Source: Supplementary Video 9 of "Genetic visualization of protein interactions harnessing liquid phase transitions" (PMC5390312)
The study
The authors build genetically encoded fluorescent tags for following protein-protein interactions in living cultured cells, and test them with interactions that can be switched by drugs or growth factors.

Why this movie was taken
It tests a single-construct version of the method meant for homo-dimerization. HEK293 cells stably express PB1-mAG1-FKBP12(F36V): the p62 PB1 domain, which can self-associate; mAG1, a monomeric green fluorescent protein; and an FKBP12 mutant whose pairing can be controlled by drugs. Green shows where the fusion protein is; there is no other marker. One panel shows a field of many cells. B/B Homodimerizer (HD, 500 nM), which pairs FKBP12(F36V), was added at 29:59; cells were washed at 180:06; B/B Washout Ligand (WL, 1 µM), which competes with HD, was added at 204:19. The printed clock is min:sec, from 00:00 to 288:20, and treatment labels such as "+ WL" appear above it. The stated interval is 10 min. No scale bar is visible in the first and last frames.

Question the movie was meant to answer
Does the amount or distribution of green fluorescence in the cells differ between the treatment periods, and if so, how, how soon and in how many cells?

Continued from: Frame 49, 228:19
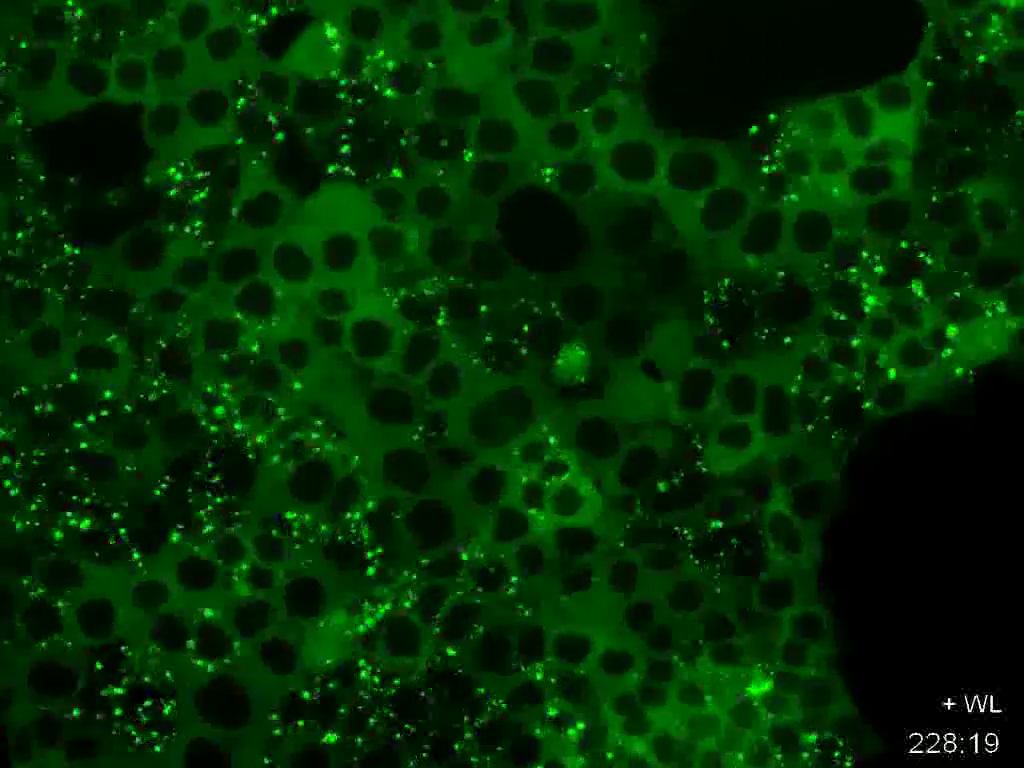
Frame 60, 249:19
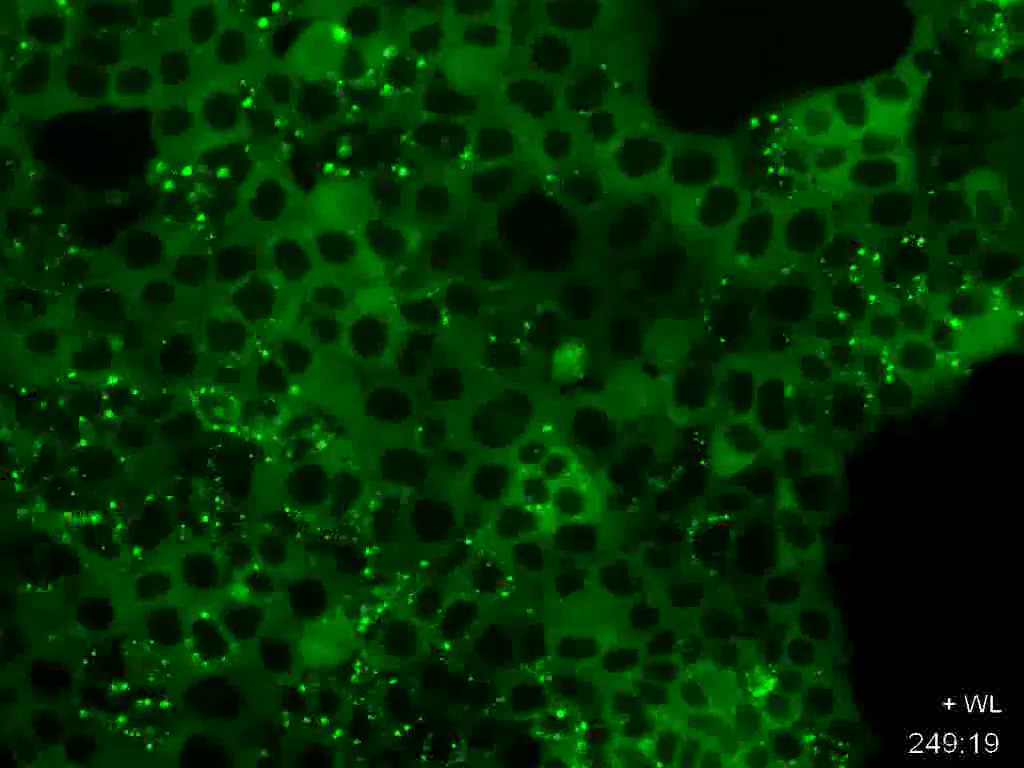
The HD-linked network is now coming apart, after a lag of about half an hour in WL. Puncta decline only slowly until about 231:19. From 237:19 onward they disappear faster in several separate groups, and by 249:19 about 40% of those present at 228:19 are gone. Fine specks are sparse in the speckled cells lower right of centre and below the round central gap. The small central group has lost most of its puncta while keeping bright, smooth cytoplasm. Dispersed signal in responders also starts to recover relative to smooth cells, as expected if fusion is rejoining the dispersed pool.

Smooth neighbours keep similar brightness and clear nuclei, so focus alone is now a weaker explanation. The lag fits WL capturing pockets as HD lets go, until too few bridges remain to hold a cluster. Slow loss of HD since the wash, almost an hour earlier, could contribute, and no wash-only control is shown.

Reversal is partial: large puncta persist near the upper-left gap and in the lower-left cells, and the group beside the right-hand gap keeps most of its puncta, probably because these clusters hold more links. Delayed collapse is now favoured over slow-to-reverse matured clusters, at least for the smaller ones.

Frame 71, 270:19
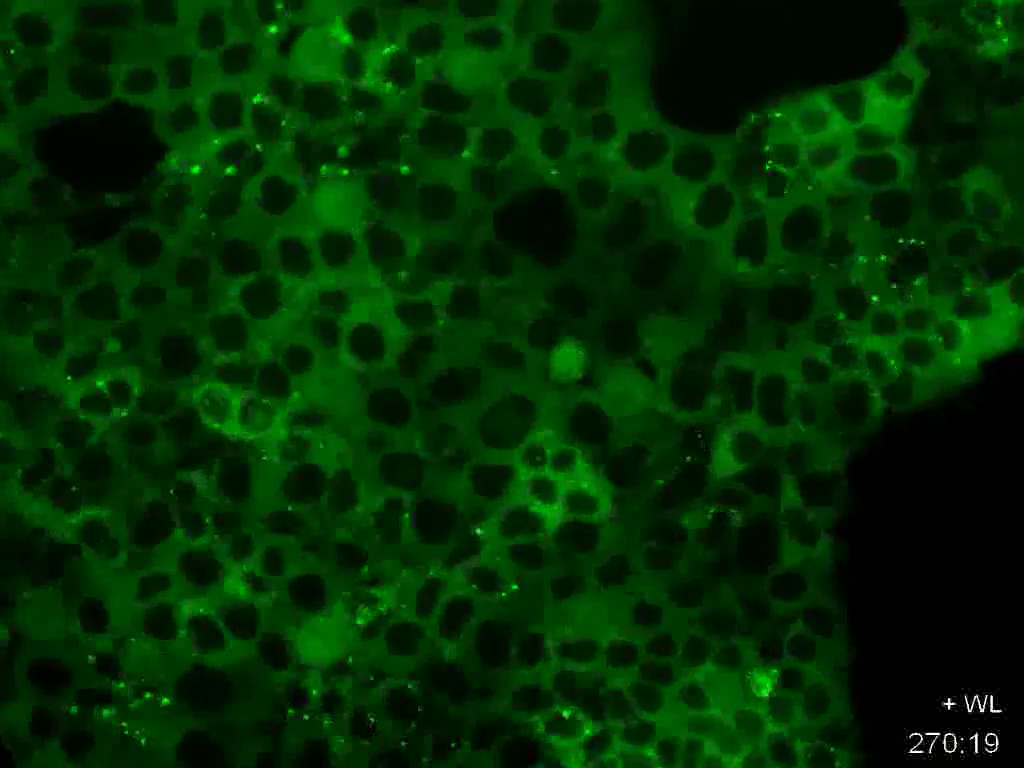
The HD-linked network is now dissolving across most responders, large puncta included, probably as WL takes over pockets that HD leaves. The loss is continuous: of the puncta in the left half of the layer at 249:19, about half are gone by 261:19 and four-fifths by 270:19. There, fusion fills the once-dark cytoplasm and nuclei re-emerge as clear ovals, most plainly in the adjoining pair of cells at left of centre. Dispersed signal in responders climbs as the puncta vanish, which favours release into the dispersed pool over degradation of the clusters. Smooth neighbours hold their brightness, so bleaching or focus explains little.

The field loses roughly 11 puncta a minute to about 258:19 and fewer afterwards, so after the lag there is a steady run-down rather than a sudden collapse. Individual clusters may still fall apart at a threshold, each at its own time, once too few HD bridges remain. PB1 contacts alone evidently cannot hold most of them. The bright rounded cell near the centre, a late responder, is nearly even again.

Remnants persist below the upper-left gap, in lower-left cells and beside the right-hand gap, but are smaller or fewer. The large puncta I singled out at 249:19 were therefore mostly slower to dissolve, not irreversible.

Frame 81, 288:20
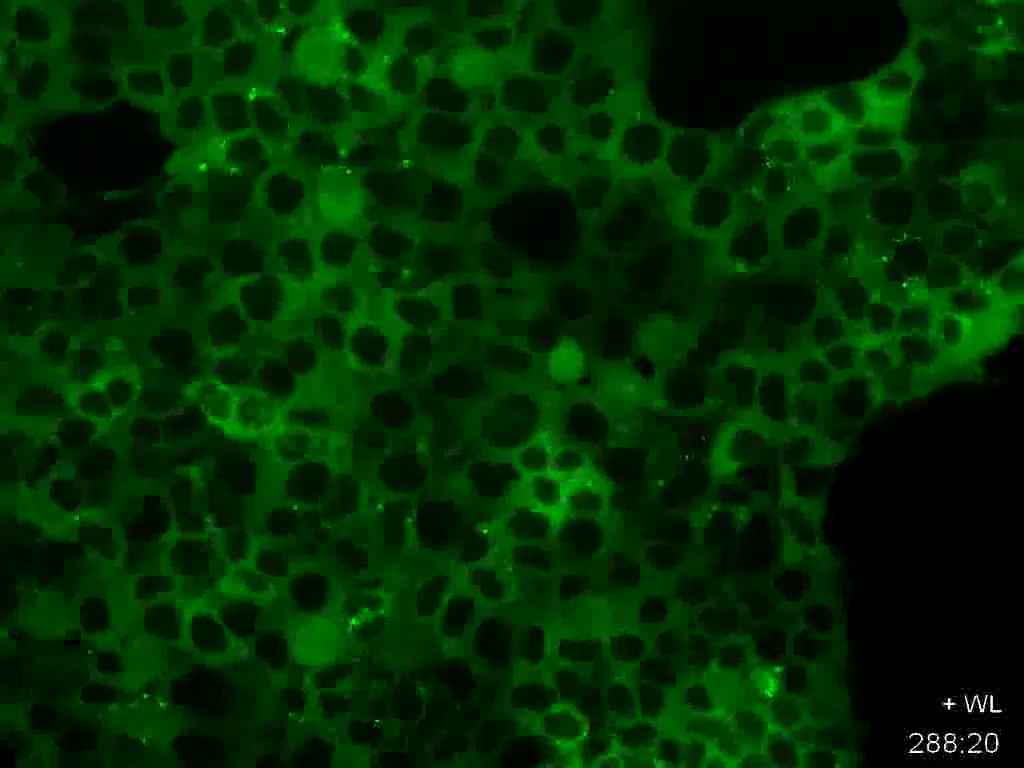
Release of the fusion protein is now nearly complete, and most former responders again show smooth cytoplasm around dark nuclei, much as before HD. Puncta in the lower-left cells dim mainly before about 280 min, leaving a few faint specks. In the cell beside the upper-left gap, smooth mAG1 signal fills the cytoplasm while only a few shrinking spots remain. Loss then slows, as expected once only the best-connected clusters are left. Nuclei stay dark, so the released protein remains cytoplasmic, perhaps still as small PB1 oligomers.

Remnants persist in the compact patch left of lower centre, beside the right-hand gap and in one bright lower-right cell. They may be slow to dissolve or have become less reversible.

Recovery of the dispersed pool is incomplete. Relative to smooth cells, the dispersed signal in responders regains only about half of what it lost. Their total signal ends about a tenth lower than before HD; that drop came around the wash and early WL, while clusters were still intact. Focus changes at the wash or some loss of protein could explain it. Dissolution began almost an hour after the wash started, so without a wash-only control, delayed HD loss could contribute alongside WL.

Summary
The fusion protein can make two kinds of contact. PB1 domains can join into chains, and HD can bridge FKBP12(F36V) on neighbouring chains, probably cross-linking them into a network that condenses into puncta. Before HD, through 29:59, the protein stays dispersed in the cytoplasm and largely out of nuclei, so PB1 alone builds almost no visible clusters. After HD, faint puncta appear in a few cells by 40:00 and are clear by 60:00. They spread through 110:00, reach a near-plateau of about 600 to 690 countable puncta from 150:06, and hold there to 180:06. Meanwhile the dispersed signal of responders falls by about 15% relative to smooth cells without loss of total signal, as expected if clusters draw in dispersed protein. Puncta persist through the wash and decline only slowly until about 231:19, well after WL is added at 204:19. They then run down steadily from 237:19, are half gone by about 253 min, mostly gone by 270:19, and survive only as scattered remnants at 288:20. Smooth cytoplasmic signal returns, though not fully. Loss of HD bridges until too few hold each cluster would explain the lag and the run-down.

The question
Yes for distribution: 00:00 and 29:59 show dispersed protein, 90:00 and 180:06 show puncta in many cells, 228:19 shows them persisting, and 270:19 and 288:20 show most gone. Onset takes 10 to 30 minutes after HD. Areas with puncta grow from about a fifth of the layer at 60:00 to nearly two-thirds at 180:06, with dense puncta in about 40%; cells were not counted singly. Faster dissolution starts about 30 minutes after WL and reaches most responders by 66 minutes. Total signal in responders, relative to smooth cells, is unchanged up to 180:06 but ends about a tenth lower; a focus change at the wash prevents reading this as protein loss. The movie answers clearly that clustering is inducible and largely reversible. It only partly assigns reversal to WL, because no wash-only control is shown.

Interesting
Neighbouring cells respond very differently. Areas that clustered by 60 to 80 min were about a quarter brighter before HD than late or smooth areas, which fits a concentration threshold, yet some bright cells bordering the upper gap stay smooth and late responders were no brighter than smooth cells. Some other property, perhaps cell thickness or endogenous PB1 partners, may matter too. Measuring each cell's thickness-corrected mAG1 before HD, and repeating in p62-knockout cells, would test this.

Clusters dissolve after a long lag, then over about 40 minutes. In this study's other movies, competitors clear PB1-based puncta within about 2 min (nutlin-3) to 10 min (AT-406, also in HEK293 cells), so a PB1 scaffold need not be slow to come apart. Slow HD release, slow WL entry or many redundant bridges are likelier, although those constructs pair PB1 with a separate AG fusion. I am fairly sure of the lag, less of the mechanism. Wash-only controls, a WL dose series and photobleaching of puncta would separate these.

Some remnants outlast the rest, notably the compact patch left of lower centre, while most former responders regain smooth signal. Remnants may be hardened clusters or may have recruited endogenous p62 or autophagy proteins. This is speculative. Longer recording, p62, ubiquitin and LC3 staining, and photobleaching of remnants would tell.

